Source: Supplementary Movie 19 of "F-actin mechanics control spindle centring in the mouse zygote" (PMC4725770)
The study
The authors fertilise mouse oocytes in vitro, film the one-cell embryo through its first division, and test what actin, myosin, microtubules, cortical tension and the physical properties of the cytoplasm do in positioning the pronuclei, the chromosomes and the spindle.

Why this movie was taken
Inert latex beads, 0.1 µm in diameter, were injected into embryos as passive tracers of the cytoplasm. This is a control embryo, with no drug treatment, filmed during mitosis, more than 13 h after the pronuclei formed. Companion movies show beads at the early and late Pronucleus stages. Bead fluorescence is white; no other marker is mentioned. It is a single panel, one confocal Z-plane, so beads may enter or leave focus. Frames are 556 ms apart; 400 frames cover about 3.7 min. There is no printed clock or scale bar. The image is a grey disc on black; the paper does not say what the edge of the disc represents.

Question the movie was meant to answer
How do inert beads move in the cytoplasm during mitosis, and how does this compare with the Pronucleus stages?

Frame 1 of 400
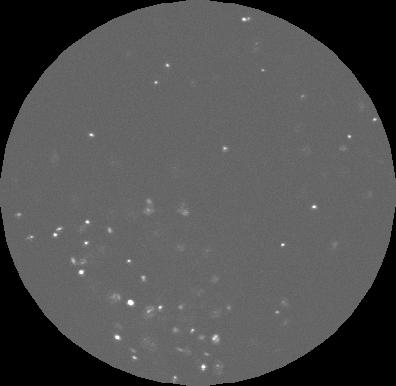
This mouse zygote is in its first mitosis, so its two pronuclei should have lost their envelopes and a spindle should be gathering the parental chromosomes, though neither is labelled here. In mouse this spindle normally assembles without centrioles. It lies in a large cytoplasm crowded with organelles, vesicles, actin filaments and microtubules, beneath an actomyosin cortex. In mouse oocytes, myosin-driven vesicles stir an actin meshwork and push objects about more vigorously than heat alone would.

The latex beads carry no motor-binding signal, so their movement should report how freely the cytoplasm lets small objects pass and how strongly it is agitated. Bead motion reflects both properties together; without a force measurement or drug, it cannot cleanly separate a softer cytoplasm from a more active one.

At the start, the beads are dispersed as separate points and a few brighter spots, probably clumps or overlapping beads. They are concentrated in one peripheral sector and sparse elsewhere, which could be a remnant of the injection site, or exclusion by the spindle or organelles; one frame cannot decide. Soft, ring-like spots are probably beads just outside the focal plane. Whether beads are caged, wandering or carried by flow awaits later frames.

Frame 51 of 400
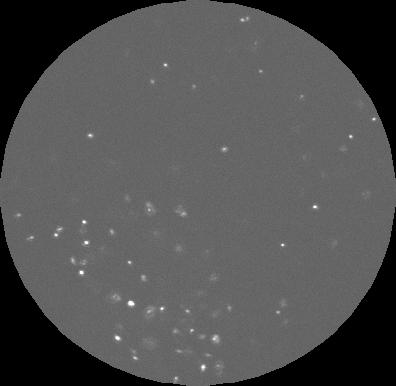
Over about 28 s, the mitotic cytoplasm holds most beads close to where they began, letting them jitter without mixing. Neighbouring beads, including those in the crowded sector, keep nearly the same arrangement. That is probably local confinement by organelles and cytoskeleton, since beads this small would spread much further in a simple watery fluid; strong streaming is not visible.

The confinement is uneven. One bead at the outer side of the crowded sector steps sideways within the first 10 s and stays there. Another, deeper in that sector, lingers until about 18 s, then makes the largest clear move over the next 10 s. Such moves fit escape from a local pocket or a push from passing vesicles or filaments; the movie cannot tell which.

A group of beads near the cortex in the sparse half also drifts slightly in one shared direction, while the opposite, crowded sector barely shifts. That could be a weak local flow, a small deformation or the beginning of a turn of the contents; it does not yet amount to a rotation, but shared drift should be subtracted before judging bead mobility. A few beads brighten or fade, probably by moving through focus.

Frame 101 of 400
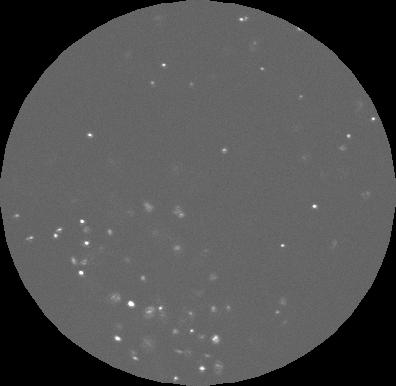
The mitotic cytoplasm still holds most beads in place: after a further 28 s or so, neighbours in the crowded sector and scattered beads elsewhere keep almost the same arrangement. Coordinated drift is slight, so neither rotation nor streaming is carrying the beads far. This persistence strengthens the case for local confinement: the typical bead's squared displacement hardly grows between steps of about 9 s and 18 s, whereas it should roughly double for a free random walk, even in a very viscous cytoplasm.

The clearest changes combine movement in the plane and in depth. Within the crowded sector, one sharp bead dims after about 5 s and almost disappears by the end while shifting little sideways, and the sharp point within a nearby soft cluster is lost over a similar period. Elsewhere in that sector, a soft bead hops inward at about 13 s, within roughly 2 s, and sharpens into focus, then stays; a close neighbour does not follow. The confocal slice therefore understates mobility, and the beads that stay trackable may favour the more confined ones. Individual beads make small, separate steps, consistent with thermal motion plus local pushes from cytoskeletal activity; their sources remain unresolved.

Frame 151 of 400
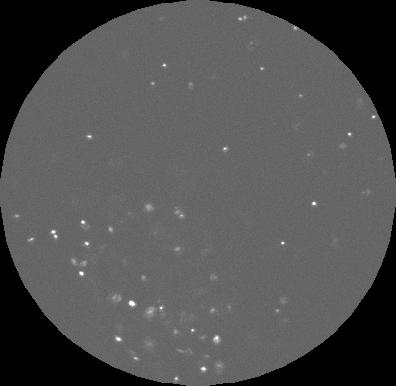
The mitotic cytoplasm keeps confining most beads over this further 28 s, yet small objects still sometimes move abruptly. In a close pair at the outer side of the crowded sector, one bead jitters in place for about 14 s, then hops past its partner within about 4 s and sharpens as it comes into focus. It does not settle: within the last few seconds it edges back toward the partner. The partner barely moves, so the cause is local, not a flow carrying both. Escape from a pocket between organelles and filaments, or a nudge from a passing vesicle, would both fit; neither structure is labelled.

Another bead deeper in the sector blurs into a broad, faint patch from about halfway, probably leaving the focal plane.

Beads on opposite sides now shift in opposite directions, with matching shifts near the other two edges. Nearly all peripheral beads share the same sense, by only about a third of a degree, which reveals a slow, slight turn of the embryo or its contents, not streaming.

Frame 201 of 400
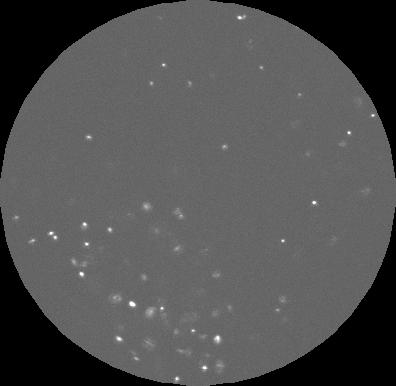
The mitotic cytoplasm continues to jostle the beads locally without mixing them; this 28 s brings no large escape. In the outer pair, the bead that hopped earlier now wanders: it swings away from its partner and back several times, is farthest away at about 13–17 s, returns, and lies close beside its partner at the end, while the partner hardly moves. A nearby bead also steps inward, partly returns, and steps inward again. Such repeated excursions probably reflect confinement in a roomy pocket whose walls of organelles and filaments differ from bead to bead, although a random walk in a viscous medium can also double back over so few steps.

The slow turn persists in the same sense, with beads all around the periphery shifting together by a small amount. It cannot explain a bead near the centre that moves several times its own expected share and dims, probably leaving focus. Thermal motion and active pushing both remain possible.

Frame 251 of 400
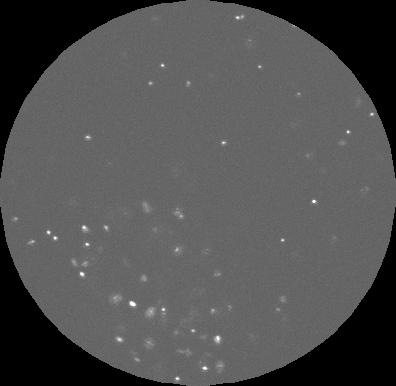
The mitotic cytoplasm still holds most beads near their neighbours, but several move independently, showing that confinement is loose and varies from place to place. In the outer pair, the wandering bead jumps away from its partner between about 3 and 6 s, roughly doubling their separation, then jitters about its new position. That fits a move into another pocket, or a pocket that reshapes, better than repeated excursions within fixed walls.

Deeper in the crowded sector, one bead steps along the cortex toward a soft neighbour after about 17 s, within a few seconds, while another steps sideways mostly in the last 9 s. A bead close to both hardly moves, so no shared flow explains them.

The bead near the centre, probably the one that dimmed earlier, creeps steadily one way and sharpens back into focus. The slow turn, which continues in the same sense, would barely move it there. Gentle local flow or active pushing could produce this persistence, but so could a random walk; with no close neighbours to compare, it stays ambiguous.

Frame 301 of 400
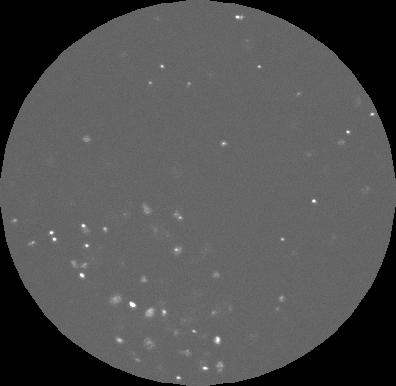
The mitotic cytoplasm still keeps most beads in place, but a clear reversal shows that displaced beads can come back. In the outer pair, the wandering bead stays apart for about 9 s and swings close to its partner within the next 4–5 s. It does not stay there: by about 18 s it has moved off again in a different direction, and it ends nearly as far away as it began, while the partner hardly moves. This weakens my earlier preference for a lasting move into another pocket: a large or reshaping pocket with preferred positions fits as well, and so does a random walk.

Elsewhere in the crowded sector, one bead gradually separates from a soft neighbour after about 14 s, and another shifts toward the cortex mainly in the last 9 s while the cluster beside it stays put. Such uncoordinated timing again argues for local rearrangement, from heat or active pushing, over shared flow. The slow turn persists in the same sense, though more weakly. The bead near the centre now makes little net progress, so its earlier creep gives no support for sustained transport there.

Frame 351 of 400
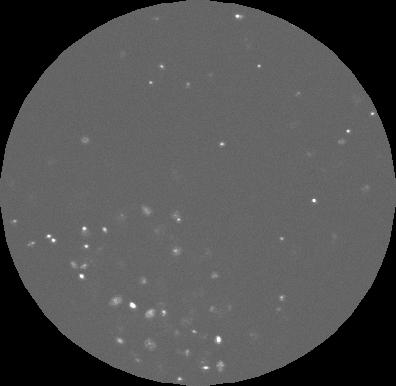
The mitotic cytoplasm still lets individual beads rearrange locally while preserving the wider arrangement. In the outer pair, the wandering bead closes on its partner within about 3 s, stays beside it until about 14 s, then shifts round to its cortical side within another 3 s or so and stays there. The partner moves little, so this is not a rigid clump turning as one; a shared, roomy pocket would fit, as would a random walk in a viscous medium.

Deeper in the crowded sector, a sharp bead, probably the one that separated earlier, starts back toward its soft neighbour after about 9 s and comes close to it by about 17 s. Such a return favours loose confinement over steady transport. Another bead sharpens within 4–5 s, then fades again, probably crossing the focal plane.

The slow turn continues in the same sense, now by less than a fifth of a degree. The bead near the centre makes a small late shift beyond its expected share, but its cause, thermal or active, remains unresolved.

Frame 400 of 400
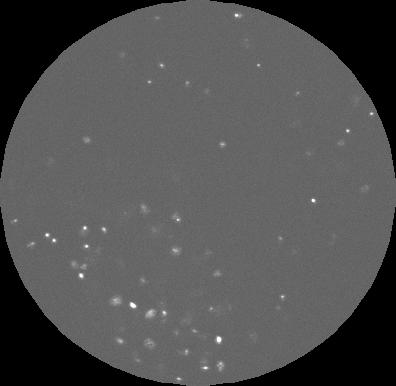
The mitotic cytoplasm ends the recording as it began, holding most beads near their neighbours while letting a few move abruptly. The most striking case is a faint, slightly defocused bead in the sparse half opposite the crowded sector. After holding its place, it runs inward, away from the cortex, between about 6 and 8 s, covering about 5% of the disc's diameter in roughly 2 s. It passes through intermediate positions in successive frames and sharpens as it goes, so this is one bead moving, not one leaving focus as another enters. It then stops near its new place. Nearby beads do not follow, so a broad flow is unlikely. So long and straight a run is unlike the jitter of the other beads and suggests a brief active pull or push, perhaps by a passing organelle, though nothing that could carry it is labelled.

In the outer pair, the wandering bead moves away from its partner again, clearly by about 9 s and further until about 20 s, so its last position was temporary.

The slow turn is no longer clear: beads on one side shift together slightly, without matching shifts elsewhere.

Over 3.7 min, a crowded, loosely confining cytoplasm with occasional local rearrangements, and one rare fast run, fits best. Separating a softer cytoplasm from stronger agitation needs force measurements or drugs.

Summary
In this zygote's mitotic cytoplasm, organelles and cytoskeleton probably confine the beads loosely, while heat and perhaps active pushing make them jitter and occasionally hop. Most beads keep nearly the same neighbours for all 3.7 min, and the initially crowded sector remains crowded, so the contents do not mix visibly. For the typical bright bead, squared displacement grows only about sixfold while the waiting time grows sixteenfold (2 to 36 s), once shared motion is removed; a free random walk, however slow, would grow sixteenfold. Superimposed on this, the beads turn slowly together by about 2° in all, clearly from about 56 to 195 s and only weakly before and after.

Individual beads break the pattern. One inside the crowded sector makes a large move at about 18–28 s. In the outer pair, one bead hops past its partner at about 70–74 s, jumps away from it at about 115–117 s, swings back at about 148–151 s, and moves off and returns again, ending well apart, while the partner largely follows the slow turn. A faint bead in the sparse half runs inward at about 201–203 s, crossing about 5% of the disc's diameter. Because neighbours do not follow, streaming is unlikely. Other beads fade or sharpen, probably by crossing the focal plane. The spindle, cortex and motors are unlabelled, so no movement can be assigned to them.

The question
This movie answers the first part. During mitosis most beads jitter near their starting places, a few make abrupt or reversing moves, one makes a brief fast run, and none shows sustained directed transport. Comparing frames 1 and 400 shows the preserved arrangement; frames 139, 211, 277 and 400 show the outer pair changing its spacing; frames 362–366 contain the run. One plane favours beads that stay trackable, and slow rotation must be subtracted.

The companion movies answer the comparison for one embryo each. Over about 18 s, the squared displacement of typical bright beads in the early Pronucleus embryo is roughly ten times that in this mitotic one, and it grows almost in proportion to time, as for nearly free wandering. In the late Pronucleus embryo it is about as small as here, with overlapping uncertainty, and growth is again slower than proportional. So the drop in bead mobility is already present by the late Pronucleus stage and persists into mitosis, with no clear further change. This assumes equal magnification, which the similar size of focused bead images supports. Bead motion alone cannot say whether the cytoplasm stiffened, became more crowded or became less agitated.

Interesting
First, the faint bead's run is about fifty times the typical displacement over the same 2 s. I am confident it is one bead, because successive frames catch it on the way. It may have been carried or pushed by a moving organelle or vesicle; that is a guess. Labelling organelles, actin and microtubules in turn, and repeating with nocodazole or cytochalasin, would test it.

Second, the beads turn together almost like a solid body, by about the same angle at all measured radii. I am confident of the turn, not its cause. The late Pronucleus embryo turns by less than 1° in the opposite sense, so this need not be a mitotic process; the whole embryo may simply be rolling. Tracking a polar body or cortical marker alongside the beads would distinguish embryo rolling from cytoplasm turning beneath the cortex.

Third, mobility differs sharply between near neighbours: one outer-pair bead wanders while its partner barely leaves the common drift. This could reflect different local pockets, or a partner stuck to an organelle. In mouse oocytes in prophase I, particles smaller than the actin mesh are thought to diffuse freely (PMC7054987), so if the zygote's mesh is similar, finer crowding or sticking may matter more than mesh size. The difference is clear; its explanation is a guess. Differently coated beads with an organelle dye would help test it.

Fourth, several soft bead clusters in the crowded sector persist from frame 1 to 400 while changing their apparent shape. They could be loose clumps, beads sharing a compartment, or overlaps in depth. Fast volume imaging with a membrane or lysosome dye would help, and would also check that the beads are truly inert.

